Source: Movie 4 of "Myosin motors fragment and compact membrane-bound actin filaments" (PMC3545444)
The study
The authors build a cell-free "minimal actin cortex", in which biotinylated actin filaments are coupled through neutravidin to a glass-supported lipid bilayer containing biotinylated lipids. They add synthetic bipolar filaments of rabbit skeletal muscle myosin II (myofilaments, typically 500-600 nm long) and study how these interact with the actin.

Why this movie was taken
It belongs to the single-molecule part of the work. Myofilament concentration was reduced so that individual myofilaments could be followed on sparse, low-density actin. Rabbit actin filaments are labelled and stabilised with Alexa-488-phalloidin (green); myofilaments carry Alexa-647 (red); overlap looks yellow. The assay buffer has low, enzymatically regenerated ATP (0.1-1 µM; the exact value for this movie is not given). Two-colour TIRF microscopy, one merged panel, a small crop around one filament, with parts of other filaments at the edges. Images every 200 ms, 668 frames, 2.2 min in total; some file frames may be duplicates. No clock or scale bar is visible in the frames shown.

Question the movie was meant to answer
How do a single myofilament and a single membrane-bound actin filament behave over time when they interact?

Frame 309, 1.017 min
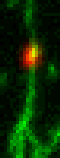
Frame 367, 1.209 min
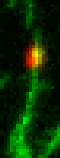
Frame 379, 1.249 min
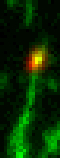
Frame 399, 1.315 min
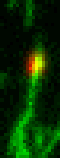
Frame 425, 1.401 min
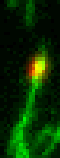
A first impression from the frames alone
Actin gathers at the motor just as it leaves its pause: folding or capturing actin may release the tug-of-war. The frames show the motor stalled to about 1.19 min with actin mainly on one flank. At 1.209 min actin overlaps more of the motor's length, and by 1.249-1.255 min it is a bright compact mass while the motor makes its fastest advance. In a bipolar myofilament, the two halves are oppositely oriented and only one is aligned to step productively on a straight filament. My inference is that bending the free end back, or laying down a piece in the opposite orientation, gives the trailing half correctly oriented actin. A self-opposing motor would then act like a miniature sarcomere, so compaction would be a cause of faster travel as well as its result. The order of events fits, but this is one event and no hairpin is resolved. A sharp hairpin would also cost much bending energy, so a hidden break with the piece folded alongside is possible.

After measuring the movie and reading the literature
Actin gathers at the motor as it restarts
In one stalled myosin filament, actin brightens at about the moment it restarts, as the paper already plots; seven seconds later a larger brightening jumps about a micrometre ahead of the motor, probably a loose neighbouring filament joining the track, and the motor does not lastingly speed up.

What the main claims need and could not get: many events, polarity-marked actin and a mass balance that closes. The mass balance was run and came out against simple capture of the visible loose filament. Everything below is one motor and one full pause.

The reader saw a paused myosin filament restart just as actin gathered under it, and proposed that folded or captured actin gave the trailing half usable track and so freed the stall.

The event is real. The motor is still (2±1 nm/s), then from about 72 s moves at 67±6 nm/s, the most extreme change in its track. Actin under it rises in two steps, near 72 and 79 s, to at least 2.2 times its plateau.

The order at the release is not secure. Actin comes first beyond error in two of four masks, and both signals leave the noise in the same decoded frame. A strained assembly slipping free explains this as well as actin coming first. Equally, motion does not clearly lead actin, as the paper's wording suggests.

The second step is clearer. The bright zone ahead of the motor jumps from about 2 to 6.5-7 pixels within about a second: at least 4 pixels in 0 of 103 frames before, 26 of 26 after. Actin behind is not used up. A piece dragged behind a motor should not appear ahead of it. A loose filament that was there before the motor landed lies beside the track until frame 395 and cannot be distinguished afterwards. I infer capture, but fixed windows lose only 186-290 units against 1655 gained, and similar losses occur at other times with no gain at the motor. Clipped black hides dim actin, yet that was not shown to close the gap. Hence even odds.

For the reader's idea, the timing matters more than the source. The 79 s gain comes seven seconds after release, so it cannot cause it. Neither it nor the 108 s gain gives a lasting speed-up (4 and 6 s windows), although a 3.2 s window hints at one after 79 s, and actin gain correlates with later speed (r=0.55, n=23), which compaction also predicts. A hairpin at the release is untested, not excluded.

The source paper plots this acceleration and rise in Fig. 3C and explains them by tension release and compaction. Movement of a free filament by a track-bound myosin filament is known for non-muscle myosin (PMC5829915). The observation is published and the causal reversal is unsupported. What remains is a caution that one rise in this example may not be breakage.

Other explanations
(a) Reader's idea: gathered or folded actin gives the trailing half usable track and frees the stall. For: actin is not later than motion, and earlier in 2 of 4 masks; a 3.2 s window gives 32 to 52 nm/s at 79 s (rank 0.15). Against: with 6 s windows the two largest actin rises, 79 and 108 s, give 52 to 35 and 33 to 35 nm/s (ranks 0.80, 0.46); actin level against speed r=0.16. But actin gain does correlate with speed afterwards (r=0.55, n=23 windows), which both this idea and plain compaction predict. Polarity unknown; no hairpin seen. About 12%.
(b) Brightness follows motion, since a motor dragging actin overlaps more track as it goes. For: r 0.48-0.59 near zero lag. Against: about 2.3 rows predict about 480, against about 1050 seen in the first step; it cannot put actin 1 µm ahead in 1 s. About 20% for the first step alone.
(c) Focus or height change. Total ROI green rises about 12% with each step (7045, 8023, 9275). Red is steady and the second change is local, so about 10%.
(d) Second rise is breakage and dragging, as the paper implies. A dragged piece should lie behind; nothing behind is lost. A piece swinging forward is not excluded. About 25%.

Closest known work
PMC3545444 (opened, source): same motor, stall, acceleration and actin rise, tension-release model. It has the other causal order and no capture.
PMC5829915 (opened in passages), nearest for capture: a free actin filament lands on an immobilised one and is moved by a non-muscle myosin 2 filament that is itself moving. It also reports motors stopping at crossings of opposite-polarity filaments, which is against the reader's idea, though both filaments were tethered. What is left as new: a probable capture with skeletal myosin on a membrane, in a record where the rise was read as breakage.
PMC9252981 (opened in passages): theory of a motor on two bending filaments; no such event in those passages.
PMC5524339 (abstract only): intermittent, faster actin sliding with a non-motile mutant myosin; different geometry.

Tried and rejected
Actin lead at release: interval excludes zero in 2 of 4 masks only. Speed boost after the 79 s rise: present at 3.2 s, gone at 4 and 6 s. Mass balance of the loose filament in fixed windows: came out against capture of that filament (186-290 lost, 1655 gained; similar losses at other times without a motor gain). Coincident loss with each rise: 4 of 7 motor rises have a fall in free signal, but one is only -35 and 3 have an increase; the motor-following window is partly geometric. Threshold of 250 for presence of the filament did not discriminate. Movie 3 cannot test order without a motor channel. Not runnable here: polarity marking, single-ended myosin, many events.

